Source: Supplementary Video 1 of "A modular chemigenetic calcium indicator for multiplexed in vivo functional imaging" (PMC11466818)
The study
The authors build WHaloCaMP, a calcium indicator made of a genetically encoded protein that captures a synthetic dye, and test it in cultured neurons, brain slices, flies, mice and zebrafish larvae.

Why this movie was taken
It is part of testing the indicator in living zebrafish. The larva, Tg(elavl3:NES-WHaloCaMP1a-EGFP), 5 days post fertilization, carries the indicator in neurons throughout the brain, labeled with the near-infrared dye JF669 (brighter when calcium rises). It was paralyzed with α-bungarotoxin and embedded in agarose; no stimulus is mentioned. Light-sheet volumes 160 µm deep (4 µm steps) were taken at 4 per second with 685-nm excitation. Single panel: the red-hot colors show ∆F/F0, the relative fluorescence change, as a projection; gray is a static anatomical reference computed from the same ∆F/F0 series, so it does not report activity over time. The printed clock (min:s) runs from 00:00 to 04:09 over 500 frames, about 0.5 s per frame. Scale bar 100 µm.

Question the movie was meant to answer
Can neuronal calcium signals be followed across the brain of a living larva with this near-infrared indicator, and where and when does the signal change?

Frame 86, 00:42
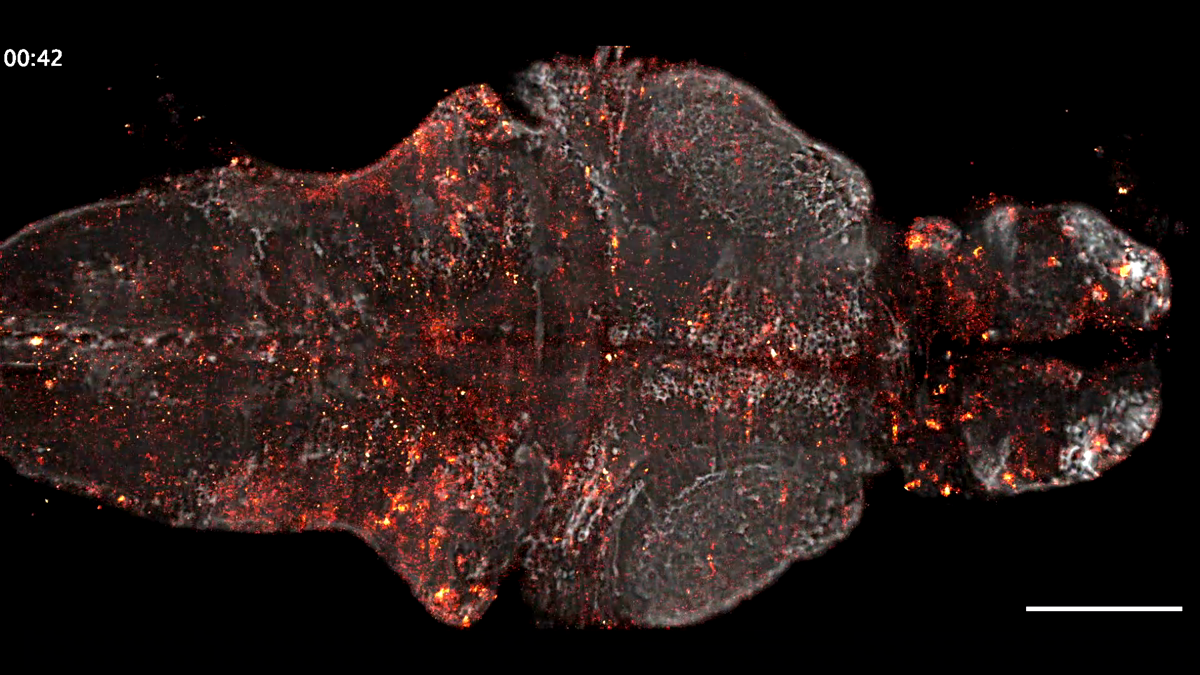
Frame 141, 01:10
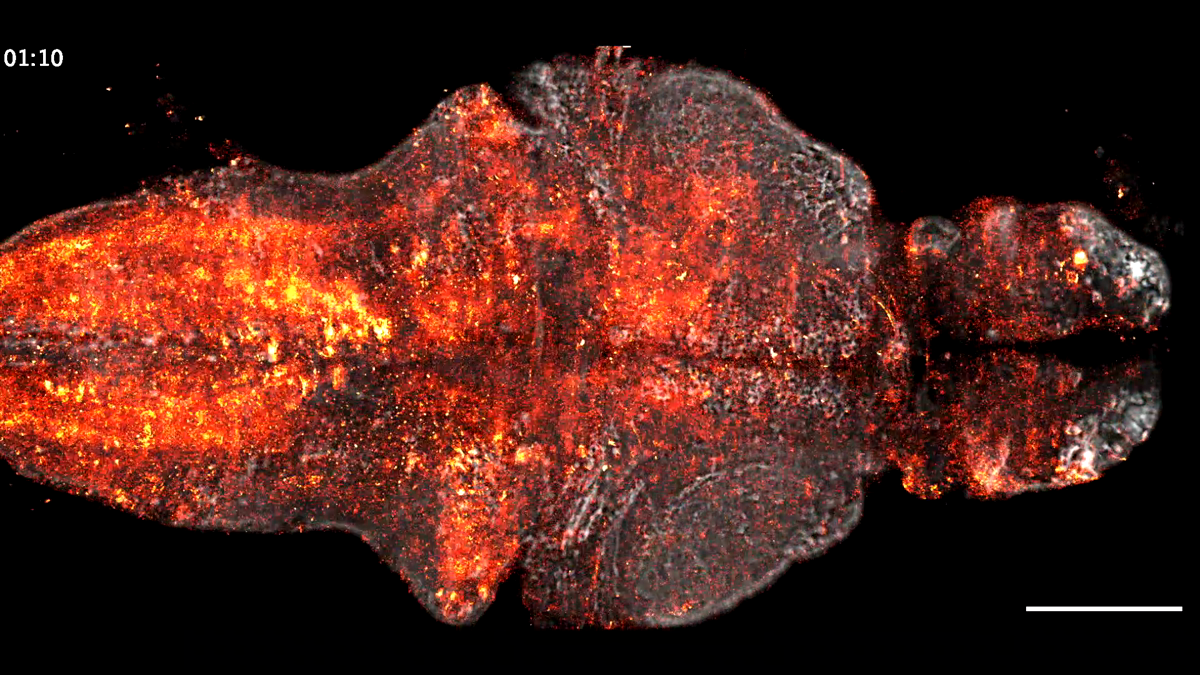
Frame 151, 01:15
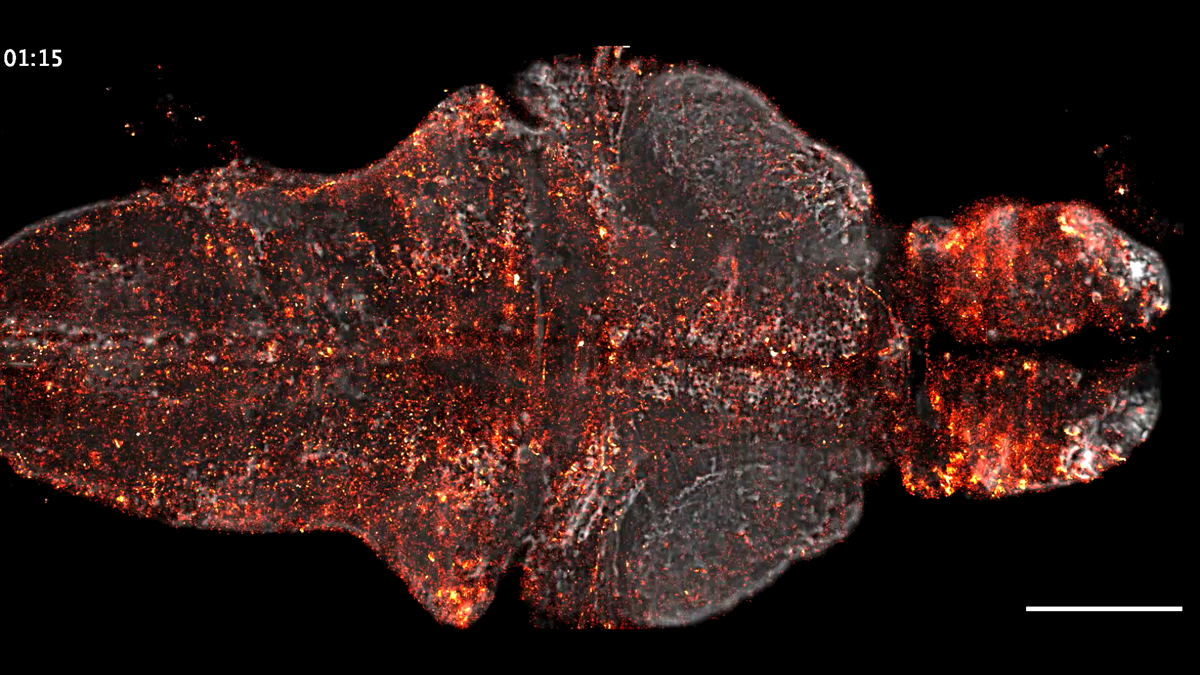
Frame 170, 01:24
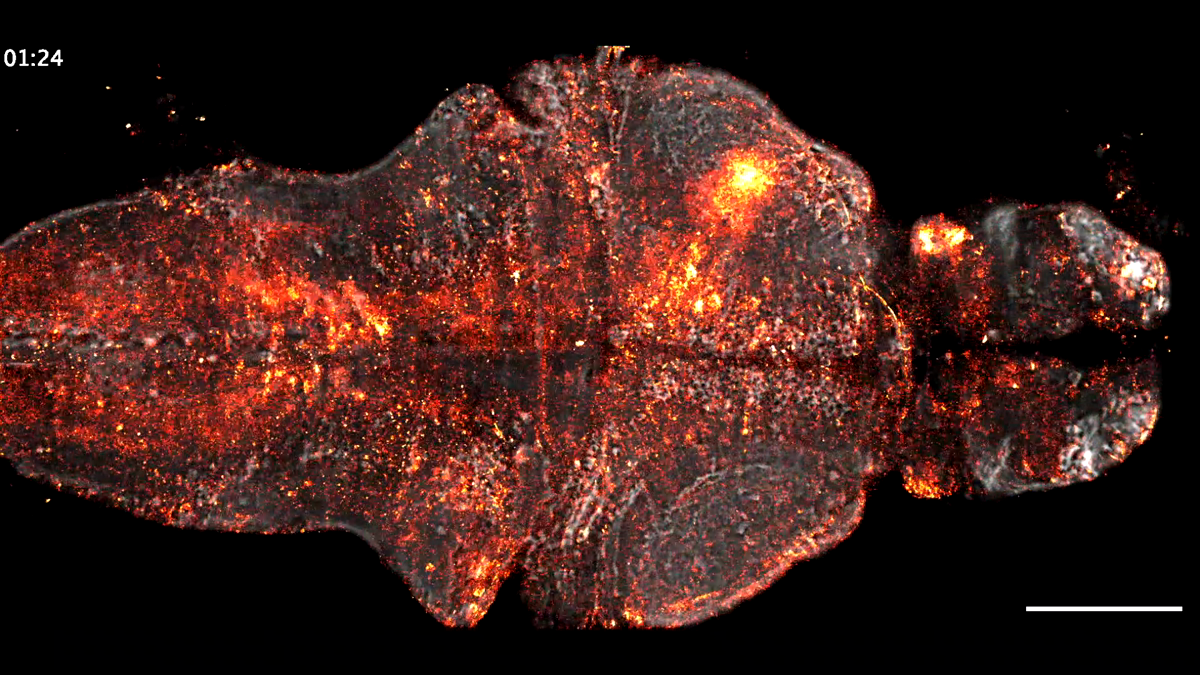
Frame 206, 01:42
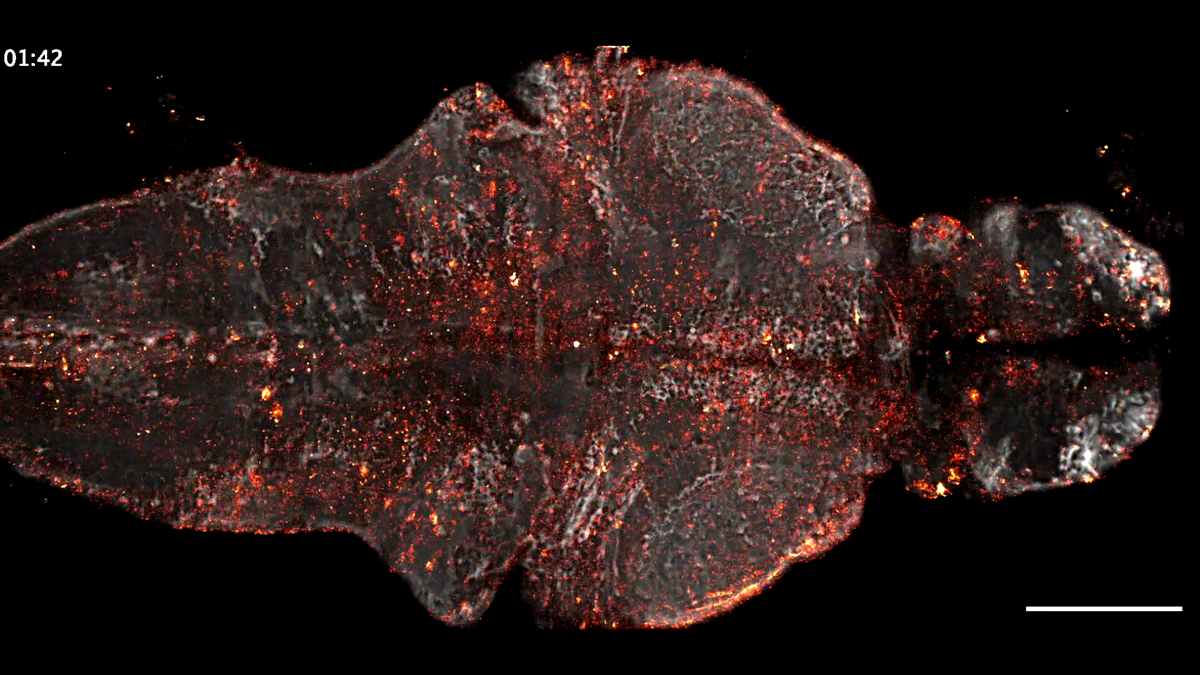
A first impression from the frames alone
A caudal hindbrain network fires bilaterally on its own, and a full premotor burst usually follows. The frames show the caudalmost hindbrain firing intensely on both sides at about 00:36, 01:08, 01:31 and 04:05, in lateral bands and medial cells. The medial rostral group, which leads ordinary bursts, is weak or silent each time. A wider bilateral burst follows at 00:37 (small), 01:10, 01:32 and 04:08, so the lag is about 1-3 s. Established knowledge: spinal and caudal hindbrain circuits can generate rhythm, and α-bungarotoxin leaves central circuits active. Inference: this may be a separate motor programme (struggle-like, postural or respiratory) or ascending spinal activity that primes the usual network. Four events are few, bursts are frequent, and the sharp rostral limit could partly come from acquisition.

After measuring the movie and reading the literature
Rear hindbrain lights up apart from wider bursts
In one paralysed zebrafish larva, a block of tissue about 0.1 mm long at the back of the hindbrain lit up on both sides four times in four minutes, in a pattern hardly like that of the fish's frequent wider bursts (cleanly alone in two of the four), and wider bursts did not follow it more reliably than chance would predict.

Two limits come first. The proposed sequence, caudal event then full burst, was tested and is not supported. And the separation itself rests on one larva, because no other movie shows this region in a usable way.

This larva produces many spontaneous bursts; most span the hindbrain and reach the midbrain. The first reader noted four moments when the caudalmost hindbrain lights up intensely. All four are in the pixels. After removing what mid-hindbrain activity predicts, they stand 13-17 robust deviations out; the next candidate, at 6.4, looks different. Only two of the four are truly alone. The first two sit inside burst trains, with the mid-hindbrain and the strip next to the cord active too.

The best evidence is spatial. In the same caudal tissue, all six pairs of events correlate 0.85-0.92, while all 36 event-burst pairs stay at or below 0.24. So these are not weak copies of the ordinary burst. Bright lateral bands alone do not define them, since frames 11 and 248 have them too.

A map that repeats this well could also be a repeating image error. Against that, the midline and gaps stay dark, unlike an illumination flash; the rostral limit follows an uneven contour with no seam at other times; and in the two isolated events signal falls toward the cord, opposite to a bend of the free end. For it, non-neural spots outside the brain are raised around event 4 (z 2-3.8), although not in events 1-2, and decreases are hidden by the 9-30% display. I keep motion or registration at about 20%.

In event 4 lateral tissue leads and medial signal rises half a second later; in event 3 both simply fall. One of two is no basis for a sequence.

Full bursts are so frequent that a random moment has one within 3 s about half the time. Three of four hits give p = 0.29-0.50, at best 0.07 in a shorter window; a second detector agrees. A simple ascending sweep from the cord is weakened by events 3-4 only.

Position suggests rhombomeres 7-8. Fin, visceral, respiratory, postural and struggle roles are untested inference.

The source paper uses the movie as a demonstration, and its one figure of this recording pictures none of the four events. The nearest paper I opened reports spontaneous medullary bursts with an early cluster near rhombomere 5; what remains new is confinement to the caudalmost hindbrain. Ten searches of an open-access index cannot prove absence. Raw volumes, a check for paired decreases, and other larvae with motor-nerve recording would decide it.

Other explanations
1. Motion or registration artefact (about 20%). For: repeating maps with bright lateral margins are what a stereotyped shift can give; spots outside the brain are raised for event 4 (z 2.0-2.1, and 3.8 at f490 just before); decreases are not displayed. Against: those spots are within noise for events 1-2 (-1.1 to -0.3) and weakly raised for event 3 (0.7-1.5, already 1.4 before it); a bend should be largest at the caudal end, but in events 3-4 signal falls there, a point that cannot be made for events 1-2; map shape changes within event 4.

2. Light-sheet or scan glitch (about 5%). For: abrupt onset, transverse limit. Against: midline and gaps stay dark, multi-frame decay, no seam.

3. Partial or late form of the ordinary burst (about 8%). For: events 1-2 occur within burst trains. Against: map correlation at most 0.24, and events 3-4 begin with the mid-hindbrain quiet.

4. Ascending spinal activity as source. Weakened in 2 of 4: in events 3-4 the strip next to the cord is weak at peak (0-21 versus caudal 86-129), though bursts reach that edge. Events 1-2 do not speak against it (strip 88-110). A cord deep in or outside the volume could hide it.

5. Sensory input, fin, vagal/respiratory, postural or struggle programme: untested. No stimulus is mentioned.

6. Primer of the full burst: tested, not supported beyond chance.

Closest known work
Nearest: PMC13541626 (opened, passages). Voltage imaging finds spontaneous stimulus-independent bursts in cerebellum/medulla in 4 of 4 fish; in two, an early-firing cluster lies near rhombomere 5. Same: spontaneous hindbrain bursts with internal order. Left as new here: bilateral activity confined to the caudalmost hindbrain, with a map unlike the ordinary burst.

PMC4841782 (opened, passages): light-sheet imaging of α-bungarotoxin-paralysed larvae with nerve recording; caudal hindbrain follows swim amplitude; fictive swims were checked not to be struggles. Differs: no isolated bilateral caudal event in passages read.

PMC6134141 (opened, passages): hindbrain map during visually evoked swimming; struggles excluded. Differs: no such event in passages read.

PMC7607007 (opened, passages): anatomy of pectoral-fin sensory neurons in rhombomeres 7/8. Roughly the same place; it is an anatomical study.

Not opened, abstracts only: PMC10545542, PMC13719168, PMC2693931 (descending and caudal-hindbrain cells); PMC10796688 (lamprey respiration).

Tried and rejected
Duplicate or spliced frames: none (minimum frame difference 5.7, median 8.9). Permanent seam near x 180: none. Spots outside the brain: within noise for events 1-2, weakly raised for 3, raised for 4 and just before it. White saturation under 1% in events, but red above 250 in 19-49% of pixels, so maps were redone with summed RGB. Caudal-to-full-burst lag against circular shifts: not significant with two detectors and several thresholds. Lateral-to-medial order: 1 of 2 events measured. Caudal-only search in Videos 3-4: no valid positive control. Other candidates (f11, f248, f366, f453) have other patterns. No call remained for further tests.

